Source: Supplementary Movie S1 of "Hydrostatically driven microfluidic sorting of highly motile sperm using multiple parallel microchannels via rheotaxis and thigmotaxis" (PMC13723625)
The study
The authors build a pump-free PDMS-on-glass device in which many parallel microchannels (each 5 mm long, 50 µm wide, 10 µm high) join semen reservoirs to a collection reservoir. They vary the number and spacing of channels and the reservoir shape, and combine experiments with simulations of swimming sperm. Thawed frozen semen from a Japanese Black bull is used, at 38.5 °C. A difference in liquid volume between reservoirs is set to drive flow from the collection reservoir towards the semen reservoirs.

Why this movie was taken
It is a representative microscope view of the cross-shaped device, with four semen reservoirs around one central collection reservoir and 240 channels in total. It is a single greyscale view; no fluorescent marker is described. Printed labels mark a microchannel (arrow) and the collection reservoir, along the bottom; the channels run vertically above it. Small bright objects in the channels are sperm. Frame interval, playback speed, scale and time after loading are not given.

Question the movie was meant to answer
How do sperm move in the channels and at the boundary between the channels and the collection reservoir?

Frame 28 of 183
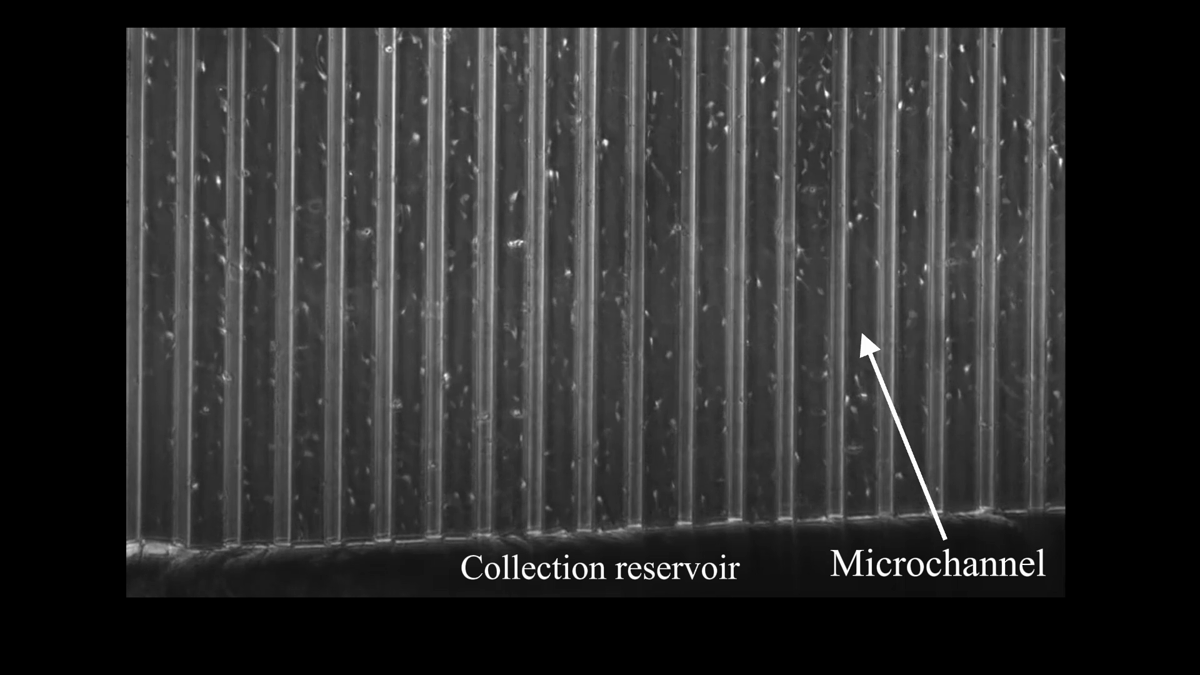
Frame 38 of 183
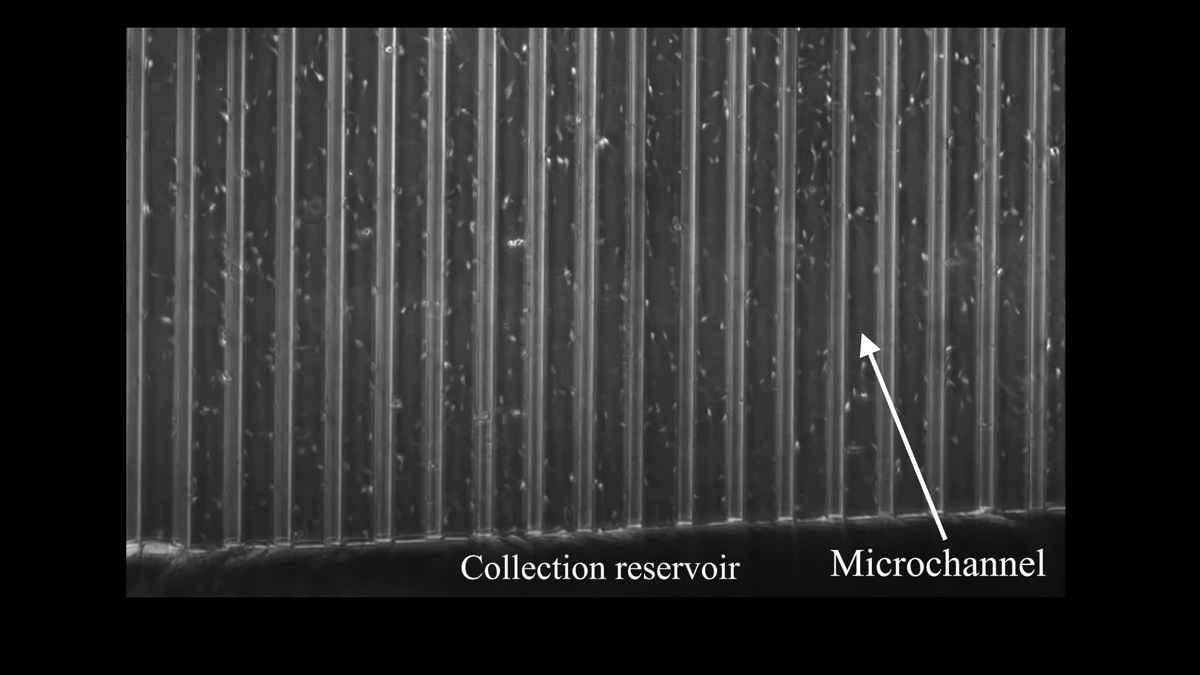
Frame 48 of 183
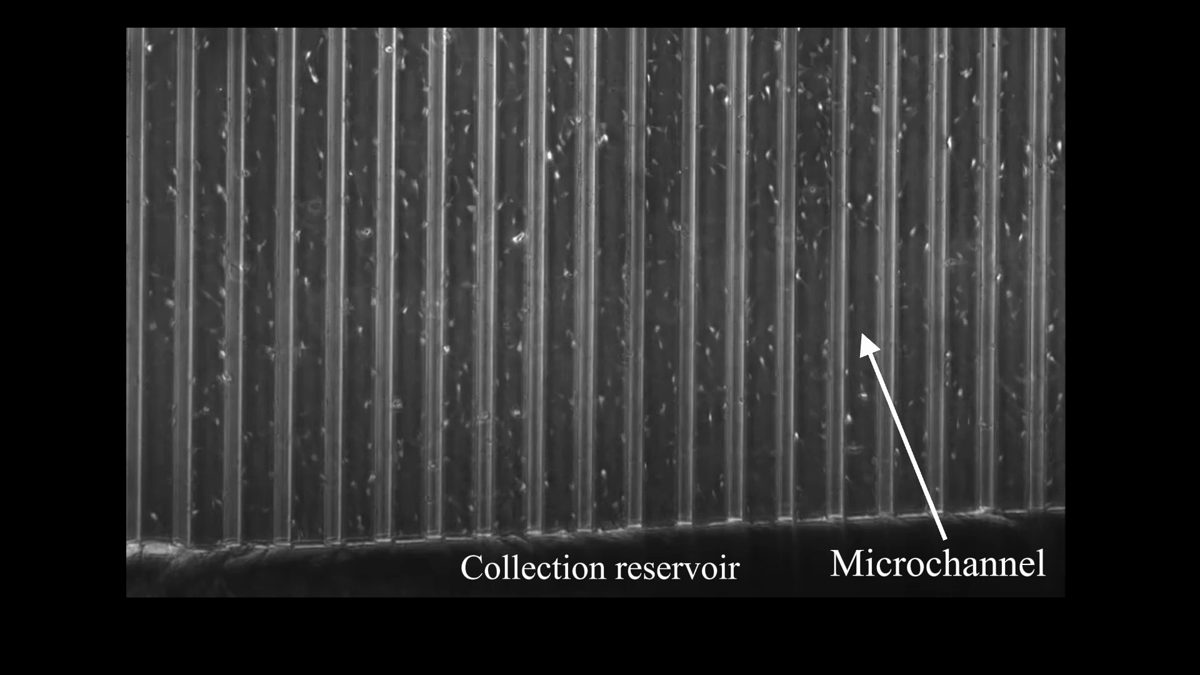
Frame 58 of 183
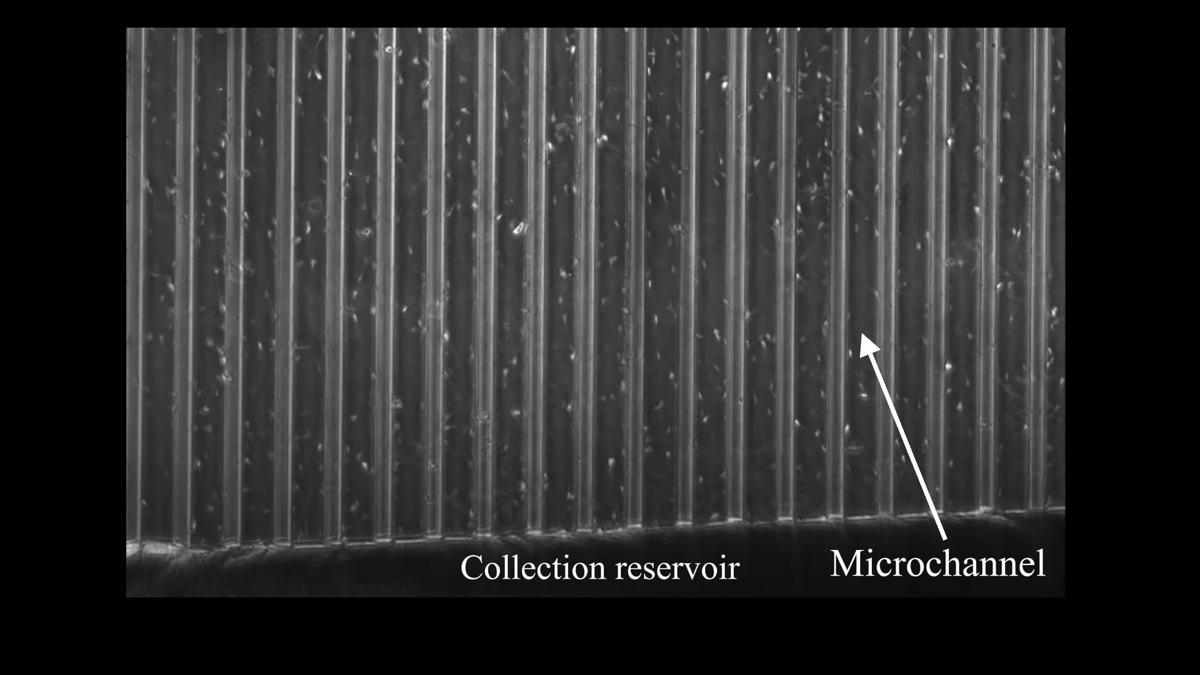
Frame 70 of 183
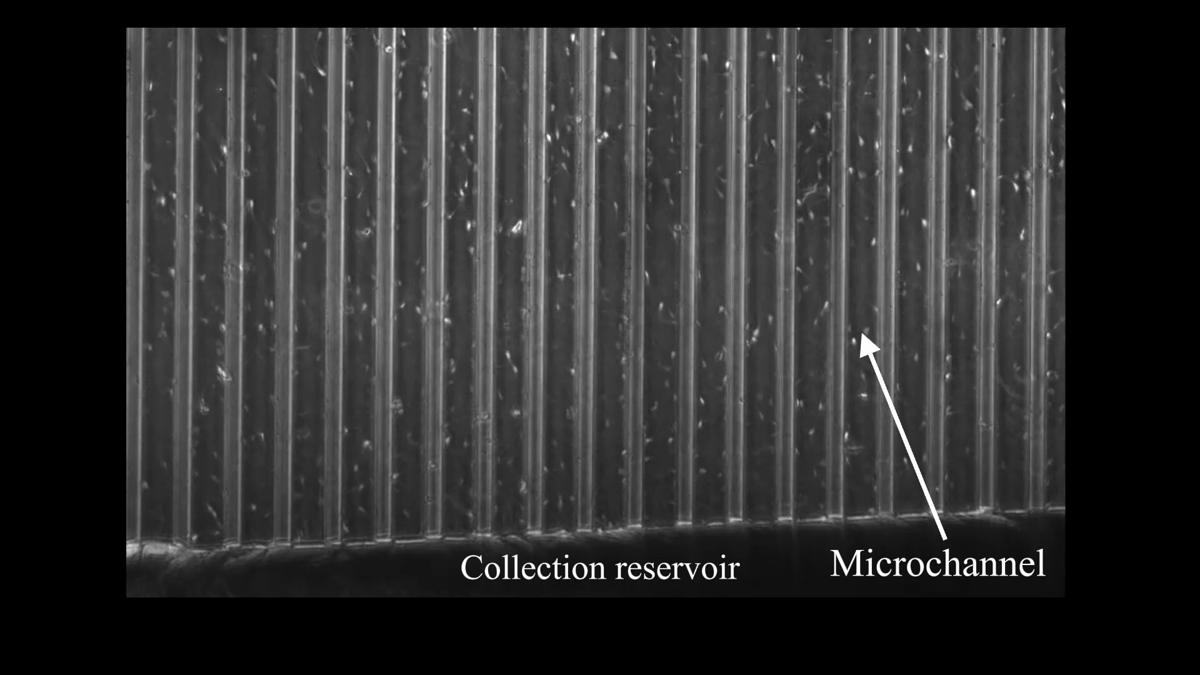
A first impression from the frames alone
Two-way, roughly balanced traffic at the channel mouths suggests collected sperm may re-enter. Frames: advancing cells vanish at the mouth edge, while others appear there and swim inward head first with the tail pointing back at the edge. My tracks gave similar numbers of arrivals and departures. Inference: if the inward cells come from the reservoir, yield would approach a balance between exit and return instead of growing steadily, and longer collection would bring diminishing gain. Turning at the dark edge is an alternative the movie cannot exclude.

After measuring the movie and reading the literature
Sorted sperm swim back into the channels
In one short movie of a bull-sperm sorter, tracking found 46 sperm appearing at channel mouths and swimming inward against 51 lost there on the way out, a return traffic that the authors already counted and reported from the same movie.

The device lets bull sperm swim against a gentle flow, through narrow channels, into a collecting pool. The first reader saw sperm leaving at the channel mouths and similar numbers appearing there and swimming inward, and suggested that collected sperm return and yield would level off.

The key tests cannot be run here. The pool is black, so no entering cell was followed from it, and yield over time is not filmed.

The traffic itself is there. In 146 distinct frames, tracking gave 46 entries and 51 exits at the mouths, against 16-17 entries and 16-26 exits at artificial mouths inside the channels. Some events are therefore tracking breaks, but not all. In a random audit I judged 8 of 10 entries and about 5 of 10 exits clear, so the exit count is the weaker one. In 40 of 46 entries the signal was brighter behind the cell than ahead, as for a trailing tail, so most appear to swim in head first, perhaps helped by the flow: inward tracks were slightly faster.

The balance is only rough. The inward share is 47%, interval 37-58%. Higher in the channels, crossings favour the pool, and in the last third there were 10 entries and 24 exits. Part of that lean comes from the tracking rules.

Turning at the dark edge is an unlikely main source. Exits were not followed by a nearby entry in the same channel above chance, either within 10 frames (9 against 7.6) or within 30 (14 against 16.3). A simulated 20% share of turners would have been noticed in 65-100% of runs. Slower turns remain possible. Return from the pool side is thus the best inference, about 80%.

The paper already says this. Its abstract gives 53% re-entry in simulation, and its Discussion uses this same movie: 155 sperm out, 107 back in, about 69%. My count fits that ratio (p=0.21). The authors attribute it to wall-following, a cause I did not test; bull sperm are known to follow corners. Their simulated concentration still rose in all cases, more slowly with wall-following, so a plateau is not shown. The supplements add no mouth counts, and the main figures could not be opened. A human-sperm device likewise reported boundary-following return, with entry about twice exit.

The observation is right and its first inference is likely, but both are the authors' own result. What remains open is how even the traffic was, which this clip cannot settle.

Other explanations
1. Turning at or just past the dark edge. About 15% as the main source. Against: 0, 2 or 4 turning tracks in view for the three linking radii, and no excess of exit-then-entry pairs. For: turns slower than 30 frames, or into a neighbouring channel, would escape the test; cells that go a little way out and turn are also 're-entry' by the authors' count.

2. Tracking breaks at the bright edge. About 5% as the full cause. They may supply 16-17 of 46 entries and 16-26 of 51 exits, and only about 5 of 10 audited exits were clear. They do not explain the 8 of 10 clear entries.

3. Passive carriage by the reservoir-to-semen flow. Away-going tracks are faster, median 1.23 (n=244) against 1.07 px per frame (n=337), p=0.0004, so flow may help. Against pure carriage: the tail-like signal trails in 40 of 46 entries. Carried cells would still come from the reservoir side.

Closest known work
PMC13723625 (source, opened): same movie, same re-entry, same consequence for yield; 107 in and 155 out, against my 46 and 51. Nothing in the claim is left as new except a possibly more even ratio, which my data do not establish.

PMC8443654 (opened at passages): nearest outside paper. Human sperm in micropockets; about 50% of isolated sperm follow the boundary back to the main channel, entering about twice as often as leaving. Differs in species, geometry and pump-driven flow.

PMC4876399 (opened at passages): bull sperm in small rectangular channels are mostly corner or wall followers; supports the proposed cause, no re-entry count seen in the passages read.

PMC9867731 (word search only): parallel-channel sorter; no matching passage on return.

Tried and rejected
Turning as the main source: no excess pairing at 10, 20 or 30 frames, with synthetic controls at 10 and 30. Artefact as the full cause: control lines and a random audit.

Not claimed: exits nearer the walls than entries (mouth p=0.20 and near-wall count p=0.06; 22 px in p=0.006 by rank test but 0.30 by near-wall count). Not claimed: a shift from entry to exit with time (p=0.026), because the track-length rules bias the ends of a short clip, though trimming did not remove the lean. No other movies exist.

